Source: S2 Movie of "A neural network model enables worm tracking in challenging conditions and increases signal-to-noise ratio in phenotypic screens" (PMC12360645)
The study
The authors train a neural network, DeepTangleCrawl (DTC), to find the position and posture of C. elegans crawling on agar, and compare it with other methods, including their earlier software, Tierpsy, which segments each dark object and reduces it to a midline (skeleton).

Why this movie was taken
It shows Tierpsy output on a recording with many worms, some overlapping, and eggs in the background; a companion movie shows DTC output on a video of this kind. Greyscale, single panel, no fluorescent marker. Worms are dark on a lighter background. Red lines are skeletons drawn by Tierpsy; a worm without a red line has no skeleton displayed in that frame. Strain, age and any treatment are not stated. The paper's training and evaluation data were taken at 25 frames per second and 12.4 µm per pixel, but whether this exported file keeps those values is not stated; about half its frames are repeats. No clock or scale bar.

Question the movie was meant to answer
On which worms, and when, does Tierpsy place a skeleton as worms crawl, meet and separate among eggs, and how well does each line follow the body?

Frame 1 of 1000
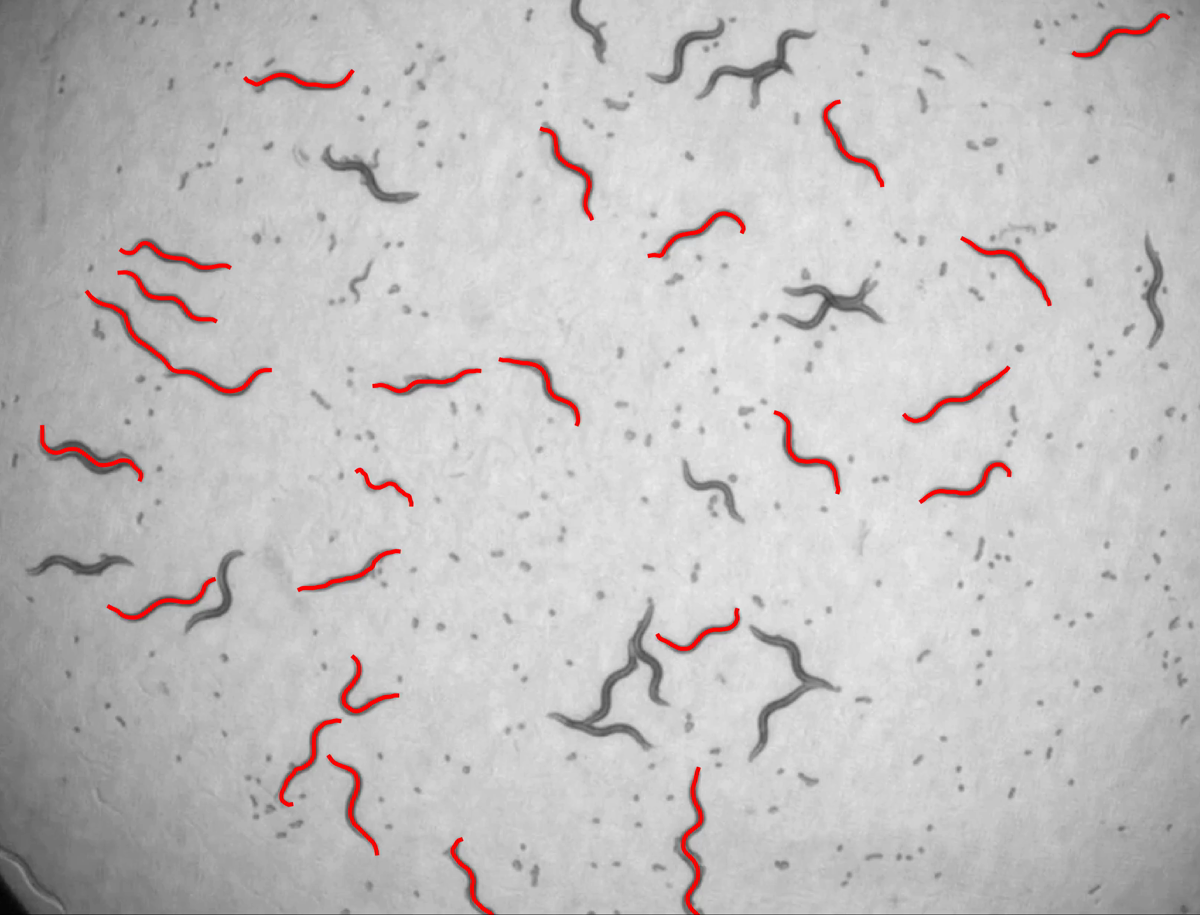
Adult-sized *C. elegans* are crawling on agar among scattered eggs, with a few smaller worms that are probably younger. A crawling worm lies on its side. In known physiology, motor neurons contract dorsal and ventral body-wall muscles alternately, and proprioceptive coupling passes the bend along the body, so the wave pushes against the agar. The S-shaped postures here fit that gait, although one frame cannot give direction or speed. Posture therefore reads out the neuromuscular rhythm, and the test is whether Tierpsy can recover it when bodies touch.

Most separate worms carry one skeleton along the body axis. Contact breaks the one-object, one-worm assumption: the four-ended crossing right of centre and the branched groups at the top and in the lower middle have no line. Three contacts do get lines, but misleading ones. At the left, one skeleton nearly twice a worm's length apparently joins two animals end to end, past a small protruding tip. Another there threads a side-by-side pair, following neither worm throughout. At the bottom, a line about 1.4 worm lengths long even before the edge cuts it probably also joins two animals, since dark material shows beside it halfway. Contact is not the only cause of loss, since the apparently solitary worm near the right edge and the paler one right of centre also lack skeletons. Eggs are not being skeletonized. Whether worms meet by chance, aggregation or mating cannot be told yet.

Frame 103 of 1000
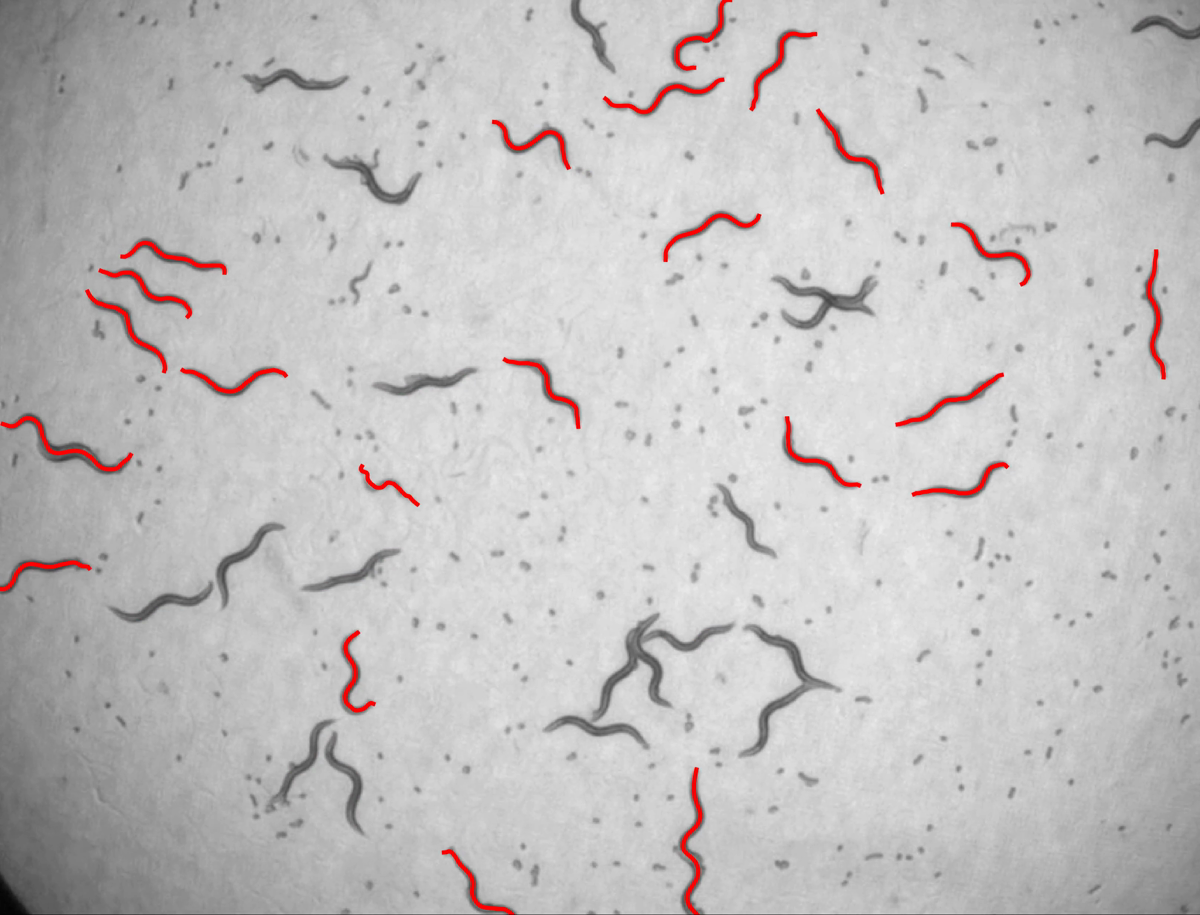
The worms are crawling along their own body axes, as expected when a travelling muscle wave pushes against agar, but activity varies: one at the left margin slides partly out of view, while several solitary worms barely move. Slow dwelling on food is known from other work and is a possible explanation, but no bacterial lawn is identifiable here.

Separation restores skeletons. The branched group at the top resolves into separate animals, each eventually with its own line. At the left, the double-length skeleton splits, briefly rejoins and splits again, confirming that it spanned two worms in near contact. Approach does the reverse: a skeletonized worm loses its line as it closes on the lower-middle chain, while a gap still shows, and only later reaches it. The four-ended crossing stays unlined, but one of its arms is lengthening, so an animal is sliding within it. In the side-by-side pair the line extends with the worm advancing toward the edge but still runs through both bodies, and the over-long line at the bottom is unchanged.

Some apparently isolated, nearly stationary worms also lose or regain lines, so these gaps probably reflect unstable segmentation rather than changed behaviour.

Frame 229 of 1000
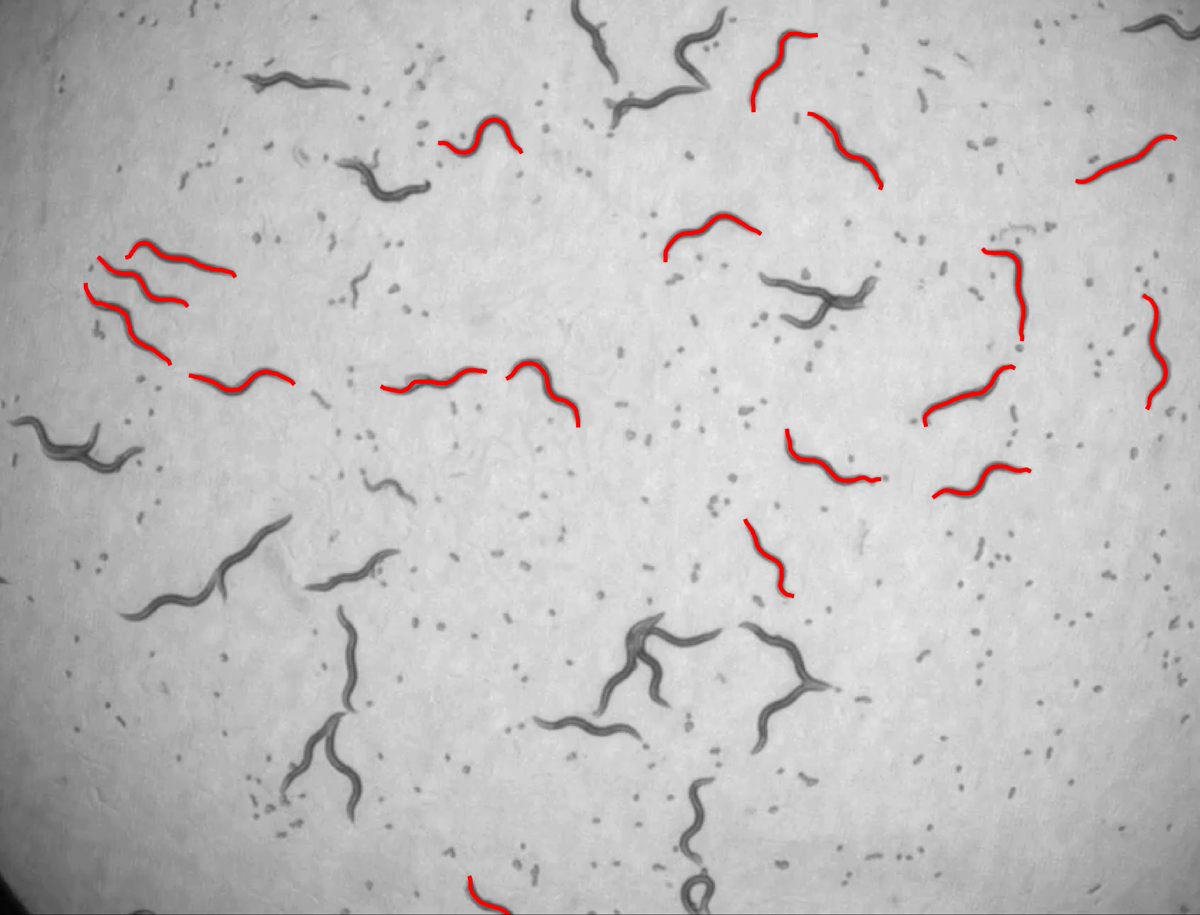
Most worms are still in slow, undulatory crawling, and a few are covering real ground. One toward the upper left of centre travels about 0.4 of a body length while its bends shift along it, and its line follows throughout. One at the upper right crawls fully into view and gains a line. The worm at the left margin loses its line while still partly visible, then leaves. In the four-ended crossing, one end draws back along the other body as the arm on the far side lengthens, leaving three clear arms, so one animal is sliding through the contact along its own axis without a line.

New contacts dominate the losses. At the top, the chain partly re-forms: one worm runs into small objects and loses its line, then its other end reaches the hooked worm, already unlined. At the lower left, a worm uncurls its hooked end and closes on a pair that has itself just touched, and its line vanishes. In the side-by-side pair, one body end bends away, making a branch, and the misleading line drops.

The bottom line is now seen to have joined two animals end to end. The lower one bends its tip out to the side, the line drops almost at once, and that animal then coils into a closed loop. Both cases suggest Tierpsy rejects branched outlines but accepts a smooth merged one. A lower-middle worm gains a line after separating, then loses it while apparently alone.

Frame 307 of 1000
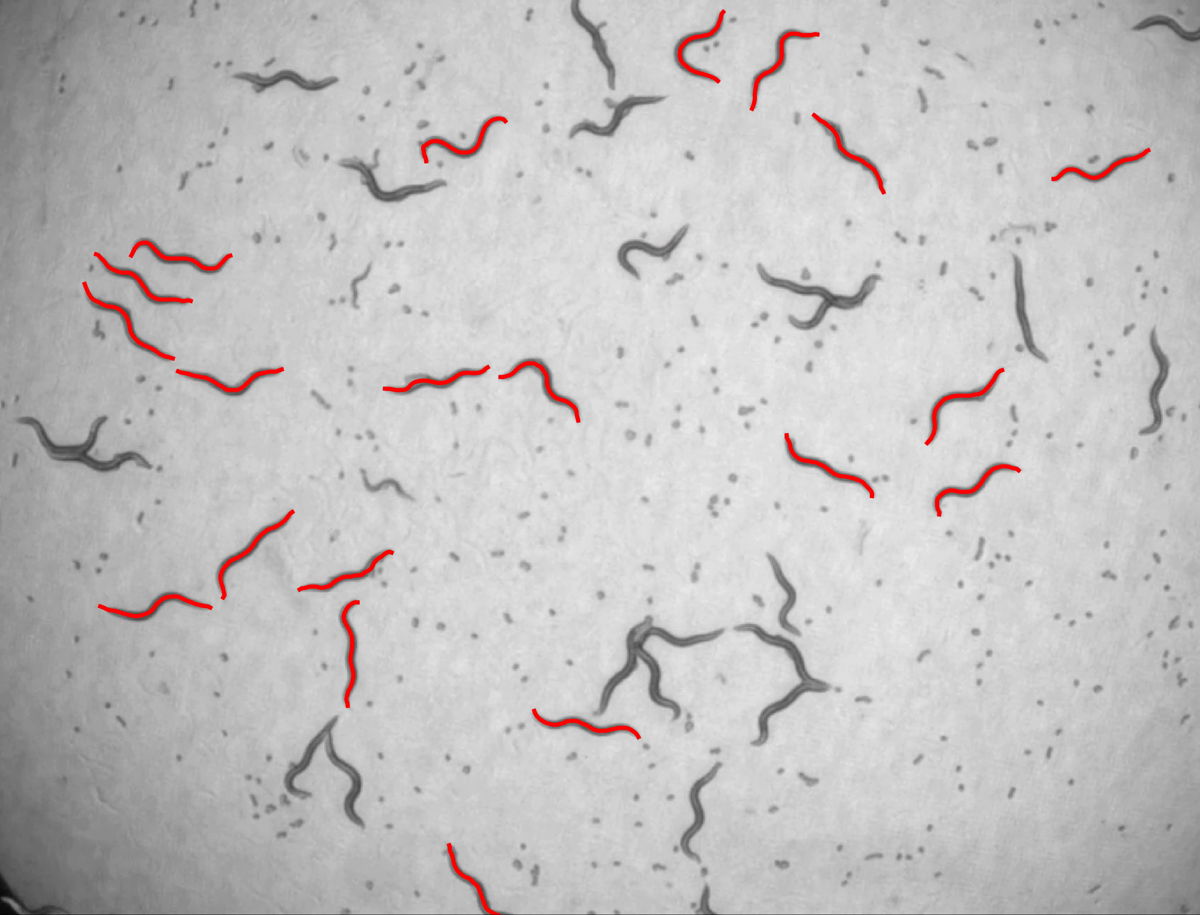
Independent crawling is now breaking up several contacts and making new ones, as body waves carry the worms along their axes. At the lower left the touching pair separates and each worm gains its own line; a neighbour then gains one as it clears another pair, which stays joined and unlined. At the top, the hooked worm also regains its line as the chain parts. Conversely, a lower-middle worm slides about a quarter of a body length toward the branched pair and loses its line while most of a body width still separates them, so the loss comes before visible contact.

At the bottom, the loop straightens well apart from the worm above, which supports a second animal having coiled.

The worm above the centre slides about 0.3 of a body length and loses its line while alone, before the end it is sliding toward bends into a deep hook, possibly the start of a turn. Two isolated worms at the right also lose lines as they crawl, while the nearly still lower-middle worm flickers on and off. Contact therefore explains only some gaps. The group that began as a four-ended crossing persists, now with three clear arms.

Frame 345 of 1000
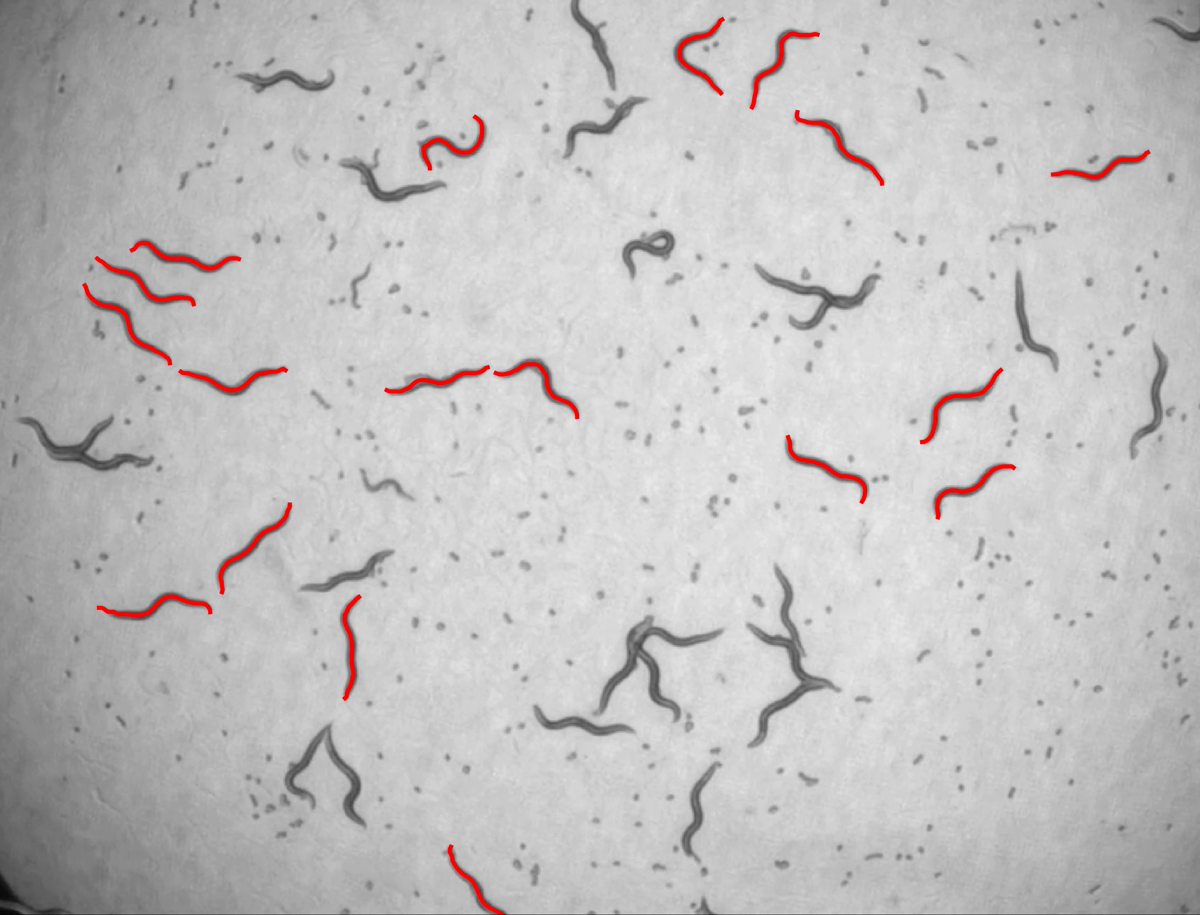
Individual worms are bending sharply or sliding along their axes while most groups hold still. Above the centre, the already unlined worm keeps its old hook and curls its opposite end back until it touches the body. This self-contacting coil resembles the deep head bend of an omega turn, known from other work (PMC5030097), but head and tail cannot be told apart here. Bending alone does not defeat Tierpsy: a worm toward the upper left curls one end strongly and its line follows.

At the lower middle, the approaching worm slides tip-first into contact with the right-hand pair, making a three-worm tangle with no lines, while that pair draws slightly away from its neighbours. Two nearly still, apparently solitary worms lose lines, again arguing against behaviour as the cause. A worm mostly beyond the bottom edge briefly gains a short line, which can describe only its visible end. The four-ended crossing persists.

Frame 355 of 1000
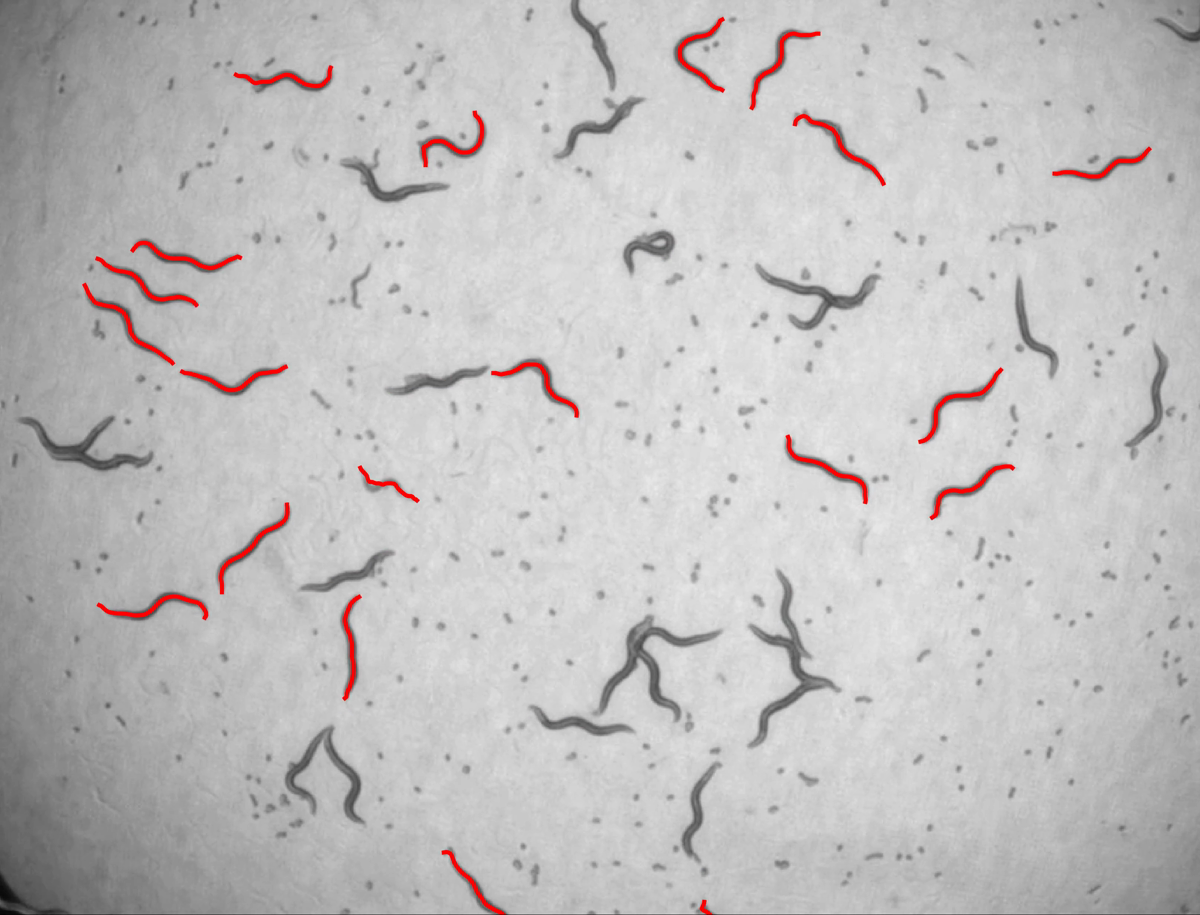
The worms barely move in this short interval: a few slide slightly along their axes or shift an end, while every multi-worm tangle, the self-contacting coil and the four-ended crossing keep their arrangement. Changes in skeletons therefore mostly reflect segmentation, not new behaviour.

The worm left of centre has just lost its line with almost no change in posture. A pale object lies against one end, and before the loss the line ran off-centre between body and object. That object has stayed in the same place while the worm's end drew back along it, so it is not part of the worm; it is probably debris or some other material on the agar, merging into the outline. Smaller spurs mark some nearby unlined worms and are probably eggs or debris, so my earlier "apparently solitary" worms may include some with non-worm contacts. Other unlined worms show no obvious spur.

A small, pale, probably younger worm gains a jagged line that partly leaves its body, perhaps because weak contrast gives a ragged outline. An upper-left worm also regains a line, and a tip at the bottom edge receives a fragment.

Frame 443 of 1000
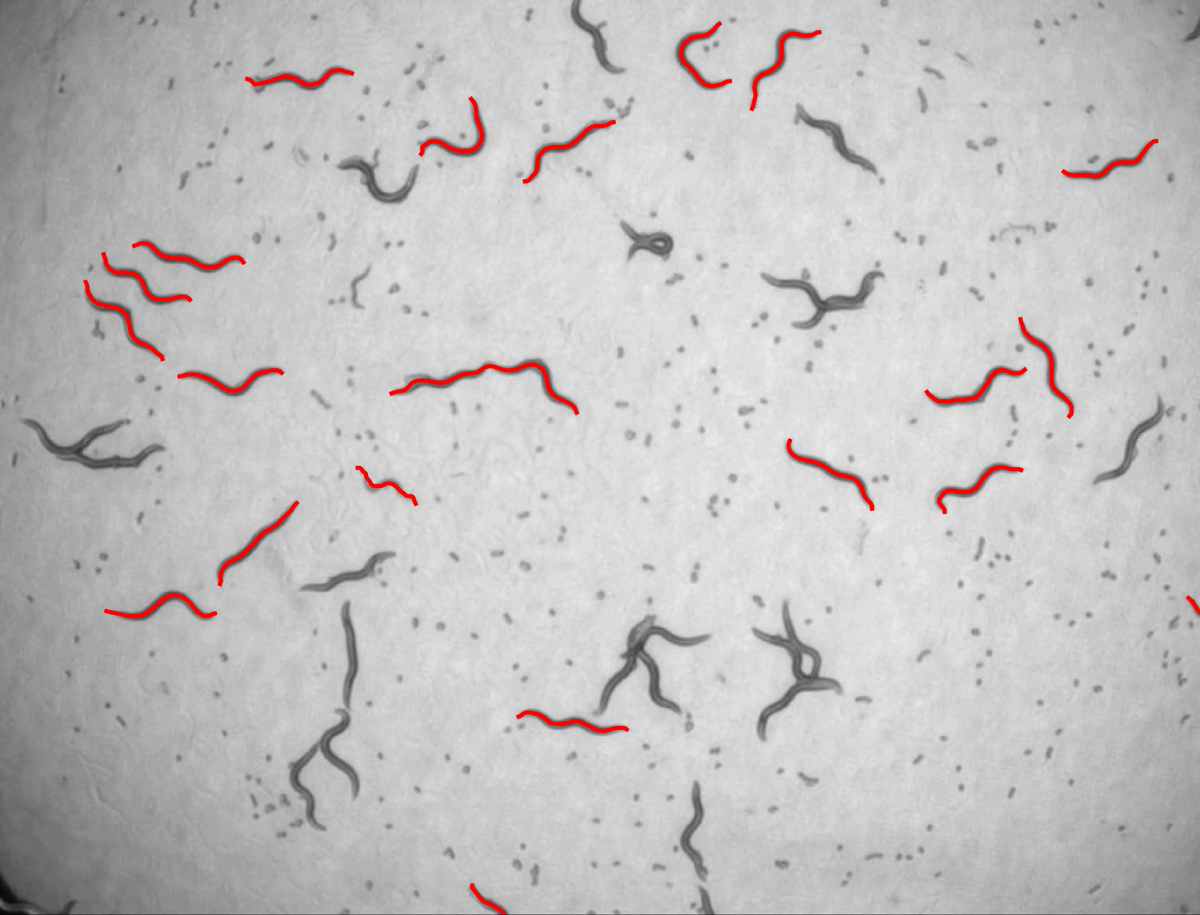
Sliding along the body axis is now making and breaking contacts. At the lower left, one of the unlined pair advances until its end comes within about half a body width of the nearly straight worm, which then loses its line. Left of centre, two worms barely move, yet Tierpsy first lines them separately and then draws one double-length skeleton across their end-to-end near-contact. This again fits acceptance of a smooth merged outline and rejection of a branched one.

Above the centre, the coiled worm slides its curled end along its own body and swings it away on the same side, so the body forms an omega shape, with a loop and two strands pressed together at the neck rather than crossed. In the omega turns described elsewhere the worm slides its head along its body, whereas in delta turns the head crosses over it (PMC5030097). This coil is still moving, and it has no line throughout.

Near the top, a worm slides off small objects at its end and gains a line, supporting the egg-or-debris explanation. At the right, another gains a line after advancing over a third of a body length. The upper-right worm loses its line with little movement, so some gaps remain unexplained. In the lower-middle tangle, the newly arrived worm bends its leading tip round to the pair's junction, enclosing a gap. The four-ended crossing persists.

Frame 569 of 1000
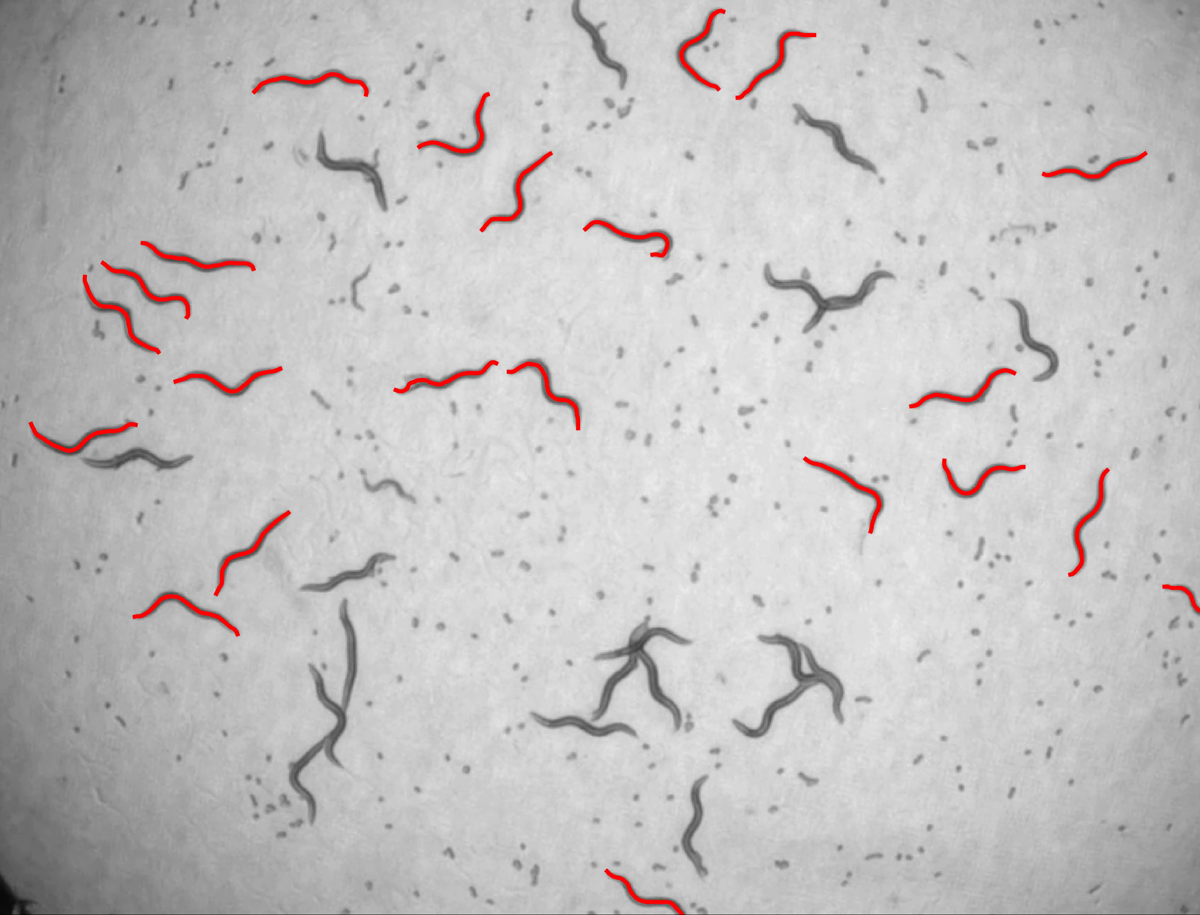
Several worms are redirecting their crawling. Above the centre, the coiled worm slides out with its curled end leading, its old hook following round the loop, and ends with only one end still hooked. It had earlier slid with the opposite end in front, so the sequence fits a reversal followed by an omega turn, a reorientation known from other work, though the head is not identified. Its line returns late in this opening, as expected once the outline no longer closes on itself. At the right, a lined worm advances slightly, backs up about a quarter of a body length, then bends its formerly leading end, and loses its line while apparently alone. Its neighbour travels about two-thirds of a body length with its line following.

The left pair separates, but only one worm regains a line; the double-length skeleton left of centre also splits. At the top, two worms come end to end, lose and regain lines, briefly share one that departs from the bodies, then part with separate lines. In the right-hand lower-middle group, the third worm keeps sliding the way it entered, its leading tip emerging beyond the pair. In the left-hand group an end slides out across its neighbours. In the four-ended crossing one arm shortens as the opposite one lengthens. None of these moves is lined, so lost skeletons hide real movement.

